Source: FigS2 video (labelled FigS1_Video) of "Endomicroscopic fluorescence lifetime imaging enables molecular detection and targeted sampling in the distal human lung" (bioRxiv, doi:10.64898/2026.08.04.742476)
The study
The authors pass a thin catheter, with an imaging fibre in its wall and a working channel for fluid, into ventilated donor human lungs outside the body. They image tissue and fluorescent SmartProbes for bacteria or activated neutrophils.

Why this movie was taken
Three supplementary videos share one caption, so its identity is uncertain. It is probably the one recorded around delivery of SmartProbe fluid (100 µL) into the alveolar space; it could instead be the anatomy or neutrophil-probe video. The label RLL probably means right lower lobe. Left: green fluorescence intensity (probably 498-565 nm, 490 nm excitation), with a colour scale that changes between frames, so brightness cannot be compared directly. Right: green fluorescence lifetime, scale 1.0-3.5 (ns), blue short, red long. Without probe, signal is tissue autofluorescence, largely from elastin-rich structures. The jagged outline is the fibre bundle's edge. Scale bar 100 µm. About 3 frames per second is stated for the system; no clock is printed, and frame numbers run 0 to 249 with some apparently missing.

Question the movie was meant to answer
What do the intensity and lifetime images show at the catheter tip in the distal lung, and do they change during the recording?

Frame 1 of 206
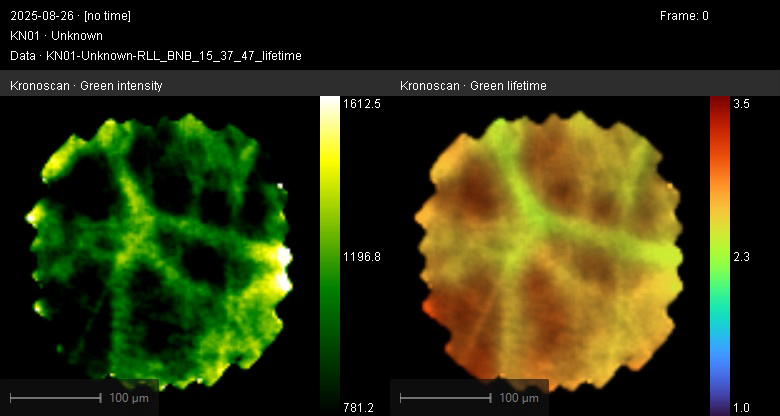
The fibre tip is resting against the gas-exchange tissue of a ventilated donor lung, where air-filled alveoli are separated by thin septa of epithelium, capillaries and matrix. Elastin and collagen in that matrix form a continuous scaffold, thickest around alveolar mouths and ducts; it stretches with each inflation and its recoil helps drive expiration. The experiment probably asks what happens when a small volume of SmartProbe fluid enters these airspaces, and whether probe reacting with bacteria or activated neutrophils can be told apart from the tissue's own fluorescence.

At the start, the scaffold looks well preserved and open: stout elastin-rich strands meet at a central junction and branch into finer septa around dim gaps about 35-70 µm across. Those gaps are probably airspace, but human alveoli are typically around 200 µm wide, so they may be alveolar mouths, partly compressed alveoli or meshes within a wall. The main strands have the shortest lifetimes, near 2.4-2.5 ns, while the gaps read 2.8-3.0 ns yet still carry roughly half the strands' signal. Deeper tissue, or dissolved fluorophore, probably glows behind them; allowing for it, the strands themselves may be nearer 2.1-2.2 ns. All these values lie within the 2-3 ns reported for human lung autofluorescence, against 4.0 ns for one bacteria-bound SmartProbe (PMC6363193). Nothing here clearly indicates activated probe, though one frame cannot exclude it, and the bright patch at one margin could simply be denser matrix pressed against the fibre.

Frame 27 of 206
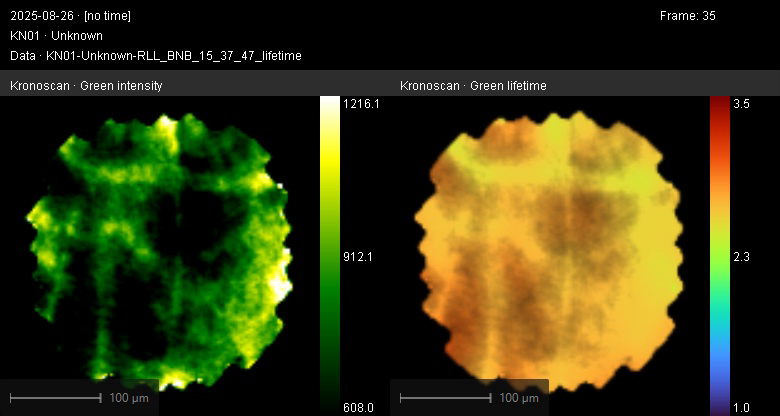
The lung tissue is moving cyclically against the fibre tip, most probably with ventilation. Twice the open scaffold gave way to a broad, nearly featureless band of dense tissue, reading about 2,200 on its own scale against roughly 1,200-1,600 at the top of the open-scaffold frames, and twice the septa and gaps returned. The dense phases lie 17 frame numbers apart, about 6 s at the stated rate, which is plausible for a ventilator breath. Each onset was abrupt, with four or five frame numbers missing, while the return took some six to eight. A quick inflation followed by slower recoil would do that, but the tip pressing into a wall or sliding along it would look similar, so I cannot assign inspiration or expiration.

After the first cycle the strands returned in a different arrangement; after the second they nearly repeated it, suggesting that the tissue slipped, then settled. Strands still read shorter in lifetime (about 2.5-2.6 ns) than the gaps. Where the band came and went, lifetime hardly changed (near 2.6 ns throughout), so either the band is more of the same autofluorescent tissue or the lifetime map averages over much of a breath; neither suggests lasting probe activation. The marginal bright patch swelled into the band and shrank again with each cycle, so it is the edge of that dense tissue.

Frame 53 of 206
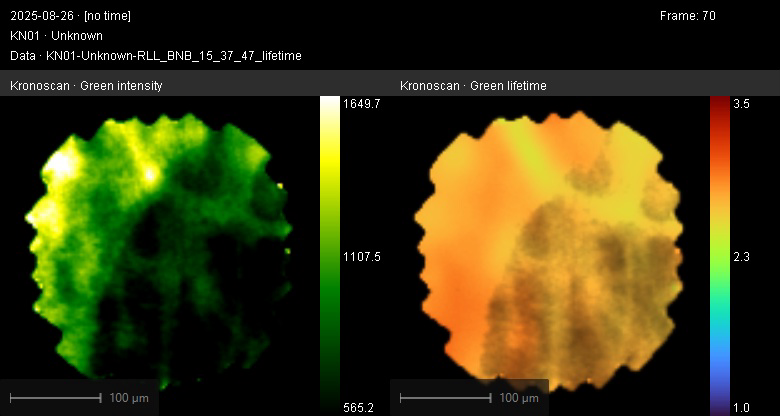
The lung tissue is still cycling against the tip, but its resting position is now drifting. A dense band displaced the scaffold once, and 17 frame numbers later, where the next breath should fall, the tissue was displaced again. This time it showed elongated gaps and converging strands instead of a broad band, so sliding past the tip now seems likelier than airspaces folding shut. Between cycles the same large gap reappears, shifted by roughly 60-70 µm.

That drift brought in a brighter region along the side opposite the dense band, whose lifetime is about 2.7-2.9 ns, crossed by a strand near 2.5 ns. The side was already near 2.7 ns when dim, and rose by less than 0.1 ns while its signal rose by more than half. More of a similar material is therefore coming into view, such as a more cellular or collagen-rich wall; secretions or probe-containing fluid remain possible, but a newly arriving fluorophore should have changed the lifetime more. The bright tissue at the other margin fades between breaths, as it should if it belongs to the moving lung and not to the fibre.

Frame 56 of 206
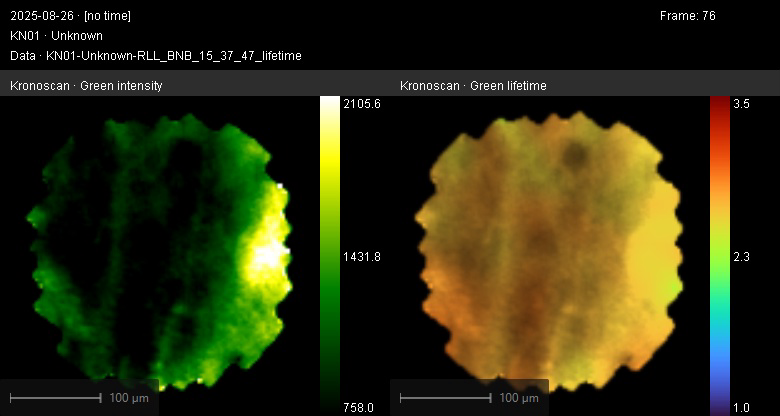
The lung tissue is being moved again, probably by the next breath, first locally and then as a whole. At first the long-lifetime wall and the short-lifetime strand crossing it hold almost still while the dim space beside them widens and the tissue bridging it thins. That could be an airspace stretching open, or septa lifting away from the tip. Brighter tissue then appears beyond an abrupt straight edge, probably because the lung moved while that image was being scanned.

After three missing frame numbers, the scene is replaced by long, roughly parallel strands, perhaps septa under tension or a folded duct wall, beside a dense patch reaching about 2,100 against 1,650 before. The lifetime map changed far less than the tissue did, so the 2.5-2.6 ns beneath this patch probably includes neighbouring frames and does not identify it; concentrated elastin would be consistent. Most of the bright wall has gone, which weakens the case for accumulating probe fluid and favours a tissue feature carried past the tip, though fluid moving with the airspace remains possible.

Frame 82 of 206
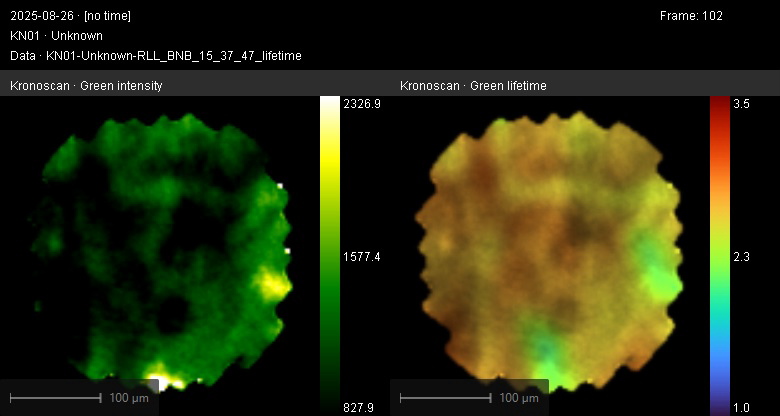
The lung tissue has carried compact bright bodies under the tip, distinct from the strand scaffold. One entered at the lower margin and another along the side wall, each with a core about 25-30 µm across. The brightest reaches about 3,200 against 2,100 before, and the lifetime beneath them fell from about 2.6 to 2.0-2.3 ns, the shortest so far. They then slid together by roughly 60 µm, so they are probably attached to tissue, and their final dimming may only reflect one leaving view. Alveolar macrophages, known to autofluoresce, fit the size; elastin bundles seen end-on, debris or labelled cells remain possible.

Meanwhile the large gap broke up and a 35 µm gap appeared, moving only about 25 µm, so the tissue is probably shearing or folding, not just sliding. The lifetime under the lower body's innermost position began to shorten eight frame numbers before the body got there, and stayed short for about as long after it left. Each lifetime map therefore averages roughly eight frame numbers to either side, close to one whole breath, and cannot show changes within a breath. No field-wide shift suggests spreading fluid.

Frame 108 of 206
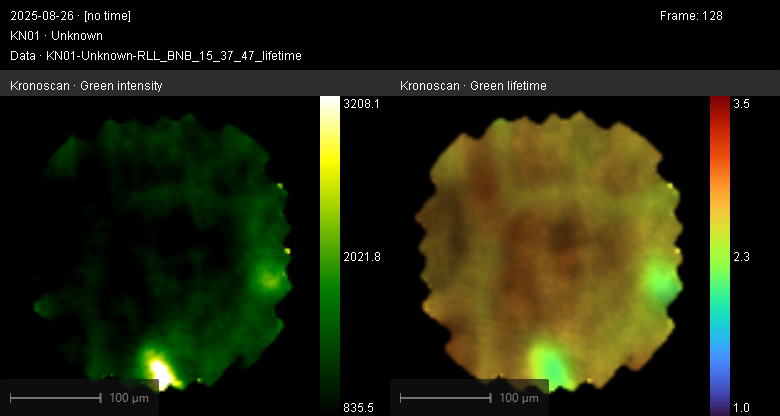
The lung tissue is rocking with each breath, its two short-lifetime bodies still attached, while its position keeps creeping outward. Both bodies moved inward together by about 40-50 µm, retreated until the lower one almost left view, then returned. Their outward positions are about 17 frame numbers apart, matching the earlier breaths, and the lower body's innermost point now falls some 20-25 µm short of where it reached one breath before. The lower body came back at about 3,100-3,200, so its earlier dimming was loss from view, not bleaching or washout.

The strand across the upper field moved less than 3 µm while the bodies made that swing, so the tissue between must deform. When the bodies were farthest out, the central gap became a slit about 140 µm long; otherwise bridging tissue often divided it. This fits septa stretching and folding with ventilation, though changing contact or focal depth could also hide the bridges.

The lower body, now seen whole, is about 30 by 45 µm: large for one macrophage, so a cell cluster or elastin fold gains ground. Its breath-averaged lifetime of 2.0-2.1 ns stays local; I see no spreading probe signal.

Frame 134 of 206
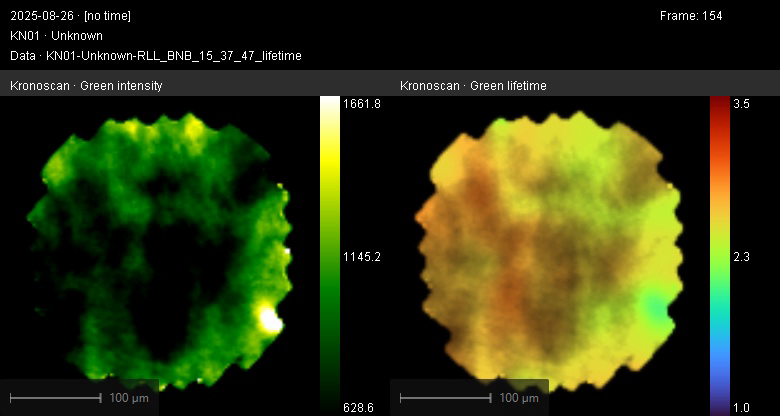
The lung tissue is still rocking with what is probably ventilation, and still creeping outward. The short-lifetime bodies moved outward, came back for a shorter visit, then moved outward again about one breath after the first excursion, and the lower body has left view once more. At this second excursion the central gap opens to roughly 70-80 µm wide, against about 40-50 µm one cycle earlier. It is dark even on a lower intensity floor, so it is probably airspace drawn wider as septa part, or septa lifting off the tip.

The newer change is in lifetime. Tissue beside and above the gap shortened from about 2.6-2.7 to 2.4-2.5 ns compared with the same phase last cycle. Each map spans about one breath, so this is a change between breaths, and I cannot say at which phase it arose. The opposite side stays near 2.8-3.0 ns, and intensity rose little. Elastin-rich tissue drifting into place or pressed closer could explain this. Arriving probe is less likely, because lung autofluorescence is usually the shorter-lived partner (2-3 ns against 4.0 ns for one bacteria-bound SmartProbe, PMC6363193), though a different probe could behave otherwise.

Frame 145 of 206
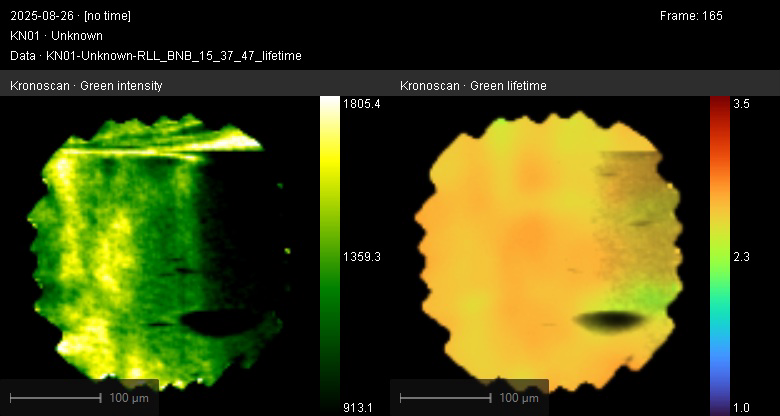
The lung's steady rocking has ended abruptly, and fluid delivery or catheter movement is now a serious explanation. The next swing began on time but veered: the short-lifetime body first moved inward by about 20 µm as before, then ran sideways by some 65 µm, and its lower partner reappeared and slid the same way. Then the lower scaffold smeared into diagonal strands while the upper tissue stayed in place, and one frame number later the whole field was streaked, so the displacement probably began partway through one scan. It came about five frame numbers into the swing, not where a new breath was due.

Now a nearly continuous sheet covers most of the field, and the intensity floor has risen to about 913 from 630-720. A sharp, lens-shaped void some 85 by 30 µm, with tiny dark streaks, is darker than the dim space around it. An air bubble displacing fluorescent fluid would look like this, though its shape is unreliable during rapid motion. Tissue pressed against a sliding tip, with a small gap, could also do it.

The map's 2.5-2.7 ns blends the sheet with frames before and after it, as does the fading of the short-lifetime patch above the gap, so neither argues for or against probe. A floor that stays raised would support fluid.

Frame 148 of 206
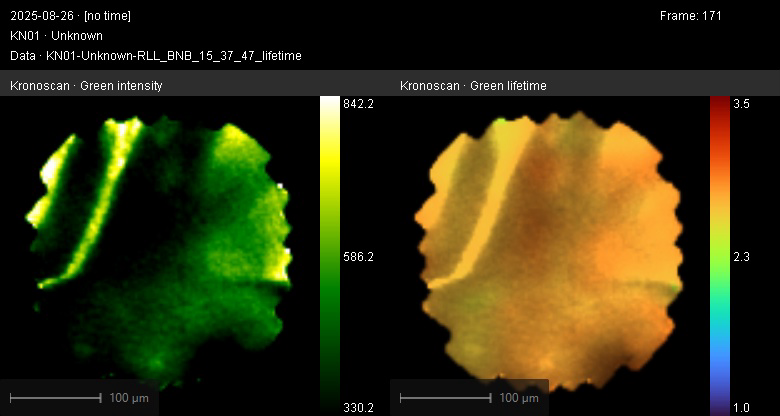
The lung tissue has pulled away from the tip or been replaced by a sparser region, leaving less fluorescent material in focus than at any earlier point. The dense sheet first persisted, its edge against the dark space shifting, while a spot about 15 µm wide in it moved roughly 40 µm, if it is the same spot. The lens-shaped void vanished within one frame, so my bubble reading is now weak.

After three missing frame numbers, the brightest signal has halved, to about 840 from 1,750, and the floor has dropped to about 330. That fails the test I set: bright fluid is not filling the field. Weakly fluorescent fluid, such as unreacted probe, could still have pushed the septa away; catheter movement or airspace opening would look similar.

Two slender strands, probably septa or elastin bundles, cross the field, and a diffuse haze beside them may be deeper tissue or dilute fluid. Their lifetimes (2.6-2.9 ns) are blended with the much brighter sheet that has just left, so they identify neither. The fading short-lifetime patch stayed at the departed body's track while the sheet moved and disappeared once those frames left the average.

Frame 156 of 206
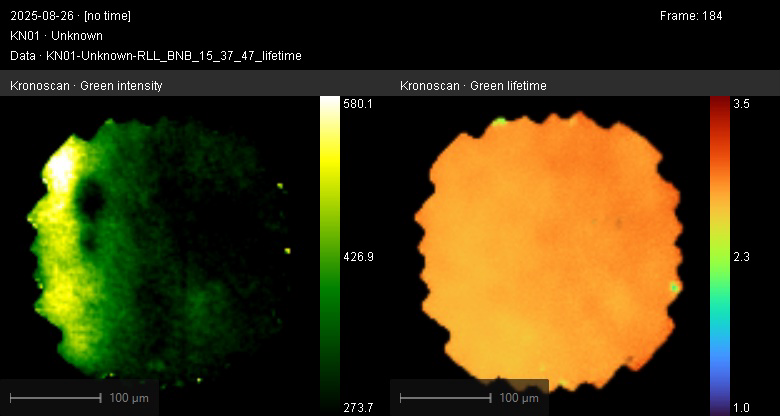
The tip has briefly lost nearly all contact with lung tissue, then met material that fluoresces across the whole field. First the slender strands gave way to diffuse tissue; after missing frame numbers the floor fell to about 51, the lowest yet, leaving a dark field and an irregular body of roughly 25 by 40 µm that barely moved. An inflated airspace, clear fluid or catheter withdrawal could explain that darkness. It also shows that the earlier gaps, with signal well above 300, probably held much out-of-focus tissue light rather than fibre background.

A smooth band about 25 µm wide then crossed the view, perhaps an airspace wall seen edge-on. Finally the floor settled near 275. Lifetime has been almost uniform at 2.7-2.9 ns since the dark field, but each map pools tissue that comes and goes over about one breath, which by itself would blur differences, so uniformity does not point to one shared emitter. Dark ovals, the larger about 28 by 45 µm, appeared in the last frame: possibly bubbles, non-fluorescent cells or small airspaces. Fluid gains little: in a companion recording where bright fluid floods the field, it reads 3.1-3.5 ns.

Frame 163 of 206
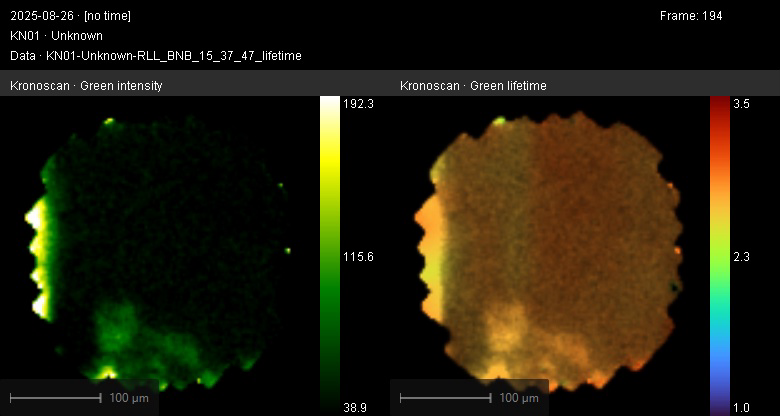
The tip has now lost the homogeneous material much as it met it, so this looks more like moving lung than fluid filling the airspace. First the bright layer slid inward, carrying both dark ovals together about 110 µm and slowing from roughly 50 to under 10 µm per frame. Ovals that keep their arrangement are most easily explained as small airspaces or non-fluorescent inclusions in a wall, though bubbles in a coherently moving fluid film would also fit.

After missing frame numbers, the floor dropped from 260 to about 40, leaving a dark field, a faint, nearly stationary clump and a bright wall at the margin. This dark phase comes 17 frame numbers after the last, exactly the breath spacing of the earlier rocking, so ventilation is probably lifting tissue off the tip and returning it. The fluorescence therefore fails the persistence test for lingering bright fluid; weakly fluorescent fluid remains possible. The lifetime map of the dark field is a breath-long average and already shows a straight boundary where nothing bright is now present, so its 2.7-2.9 ns says nothing about the dark space itself.

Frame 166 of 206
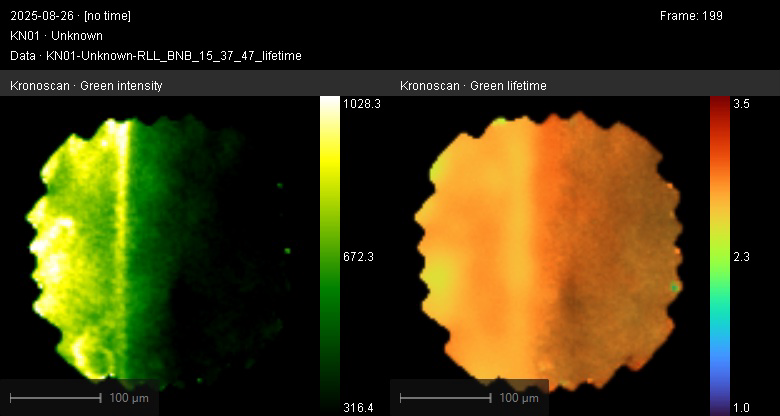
The lung tissue is returning to the tip from the same side, most probably with the next breath, and it now looks more like a structured wall than spreading fluid. In the first recorded frame of the return, peak intensity rose from about 190 to 1,150 while the open space stayed dark. The wall then separated near one end into parallel strands around a narrow gap, and a bright patch shifted about 35 µm, mostly along the edge. After two missing frame numbers, the front lies about 50 µm further in, and its bright, straight rim reads about 2.6-2.7 ns, probably an elastin-rich margin or septum seen edge-on.

The space beyond has also brightened: the floor rose from about 59 to 316, and lifetime reaches about 2.9-3.0 ns beside the rim. Out-of-focus tissue nearing the tip would do this, as might dilute fluid. This repeat of dark field then edge band supports reversible contact, though catheter movement could mimic it. The internal strands weaken the single-emitter fluid reading, without excluding probe.

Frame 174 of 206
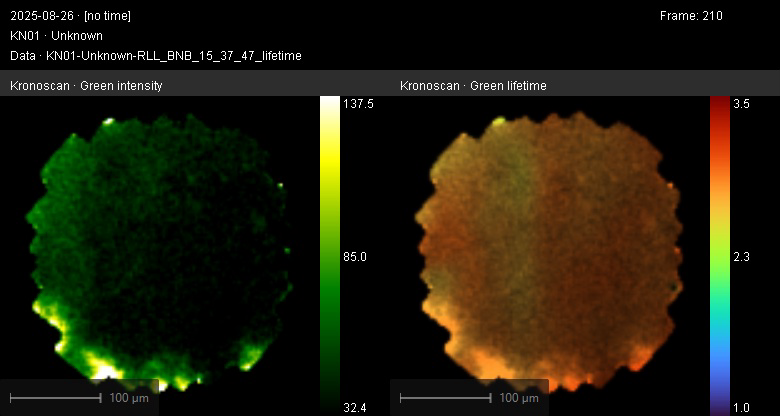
The lung tissue appears to have paused against the tip and then lifted away, completing another contact cycle that is probably one breath. The wall's rim stayed in place for seven frame numbers, about 2 s at the stated rate, while brightness inside the wall rearranged and a dim pocket formed. Sliding along the rim's own axis would leave a straight edge looking still, as would small changes in contact.

The release began at the lower margin, where an oblique edge and a dark area appeared while the rim was still present, probably because movement began partway through a scan. After three missing frame numbers the wall is gone, with marginal fragments reaching only about 138. The floor, which had risen to about 407, is now 32, the lowest yet, so lingering bright fluid again fails the persistence test; weakly fluorescent fluid remains possible.

This dark phase follows the last by roughly one earlier breath. The vanished rim persists in lifetime but not intensity, strongly supporting lifetime averaging across frames.

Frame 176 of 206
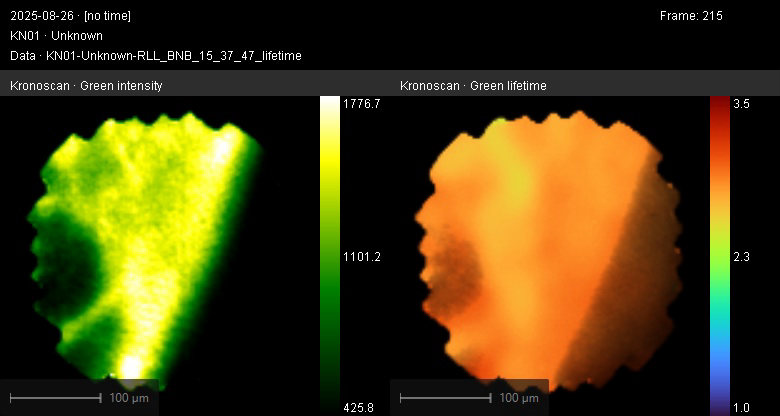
The lung tissue has come back against the tip after a brief separation, and this time it shows the most alveolus-like architecture of these contact cycles. The field first stayed dark with only marginal fragments. After three missing frame numbers, a broad bright wall fills about two-thirds of it, peaking near 1,780. Two smoothly curved dark spaces now indent it, the larger at least 75 by 115 µm and cut off by the fibre's edge, with a bridge roughly 15-20 µm wide between them. Neighbouring alveoli sharing a septum would look like this; bubbles in fluorescent fluid are possible but less likely beside internal strands.

The straight oblique margin may be a stretched wall edge or movement during a scan. The floor rose from about 30 to 426, again together with contact, which favours out-of-focus tissue light or crosstalk within the fibre over arriving fluid. Lifetime across the bright wall is about 2.6-2.9 ns. The shorter streak was already in the map during the dark frames, before the wall arrived, and the earlier rim is now too many frame numbers back to contribute, so it belongs to tissue of this contact. Nothing here specifically indicates activated probe.

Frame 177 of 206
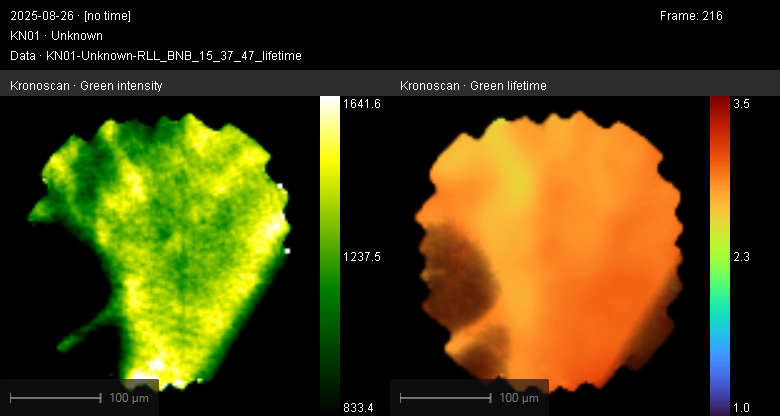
The lung tissue is still settling against the tip, and its wall is broadening rather than simply sliding across. Within one frame the oblique free edge advanced about 45 µm and tilted, while the alveolus-like spaces and the bridge between them shifted only about 15-20 µm. The wall between them widened from roughly 100 to 150 µm, so it is probably being pressed flatter or stretched by inflation; scan-time distortion could contribute.

Both spaces and their bridge survive the motion, which supports neighbouring airspaces sharing a septum over bubbles. The bridge now looks about 10 µm wide, partly because the higher floor clips its dim edges.

That floor (now 833) cuts off roughly the darkest fifth of the field, so it is not the true minimum and rises simply as tissue covers more of the view; my earlier floor-based arguments about fluid are weaker than stated. Lifetime stays near 2.7-2.9 ns over most of the wall. The shorter streak did not move with the tissue, as expected of a map pooled over about a breath, so it gives no sign of probe activation.

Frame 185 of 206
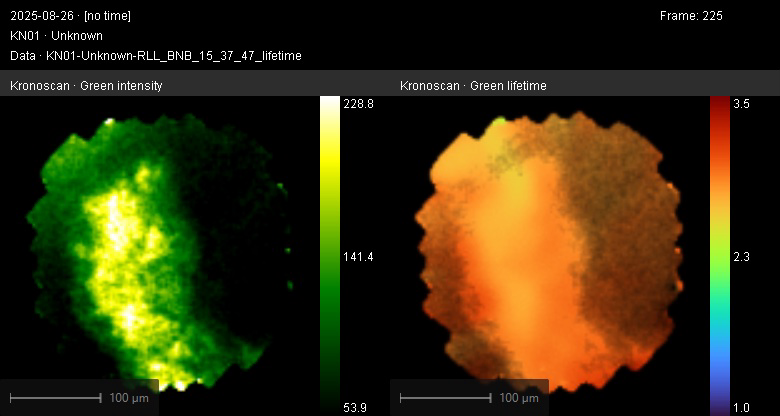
The lung tissue held against the tip for four or five frame numbers, then began to slide and lift away, completing another contact cycle. During the pause the wall kept spreading until its free edge had almost left view, and a dark spot about 10-15 µm wide drifted only slightly with it, so it is in the tissue rather than a dead fibre core; a non-fluorescent cell or small pore is possible. The bridge between the alveolus-like spaces seemed to vanish and return as the intensity floor changed, so that was clipping, not rupture.

The free edge then swung back inward, and the broadening reversed, favouring elastic stretch or flattening by contact. Its straight, bright margin may be bunched tissue, sharpened by movement during a scan. Two frame numbers later the peak fell from about 1,790 to 229, roughly one earlier breath after the last dark field. The weak, irregular band left, about 60 by 250 µm, could be deeper septa or retained secretions or fluid. The 2.7-2.8 ns beneath it did not change as the wall, several times brighter, departed, so it is mostly the wall's averaged lifetime and identifies neither band nor probe.

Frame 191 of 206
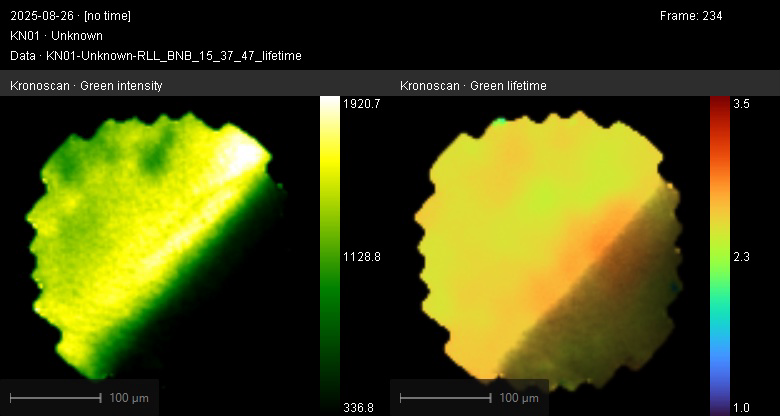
The lung tissue stayed lifted from the tip for about 2 s at the stated rate, then returned in what is probably the next breath. A last marginal remnant of the wall faded early, but the weak band hardly moved over six consecutive frame numbers, and neither did the 10-15 µm spot beside it. Secretions or cell debris stuck to the tip would behave this way, as would deeper septa during a ventilatory pause. The band would be hard to see beneath tissue several times brighter, so its apparent loss now does not decide between them. Its mapped lifetime of 2.7-2.8 ns is averaged with the much brighter walls before and after it, so the band's own lifetime remains unknown.

After three missing frame numbers, the wall covers about two-thirds of the view, peaking near 1,920 behind a straight edge. One dim oval, about 30 by 45 µm, resembles an earlier one, perhaps the same small airspace. The map has dropped to about 2.5-2.6 ns almost everywhere, including the dark space with no wall in it. A field-wide drop of that kind points to the averaging taking in different frames rather than to a change in the wall, and nothing specifically indicates activated probe.

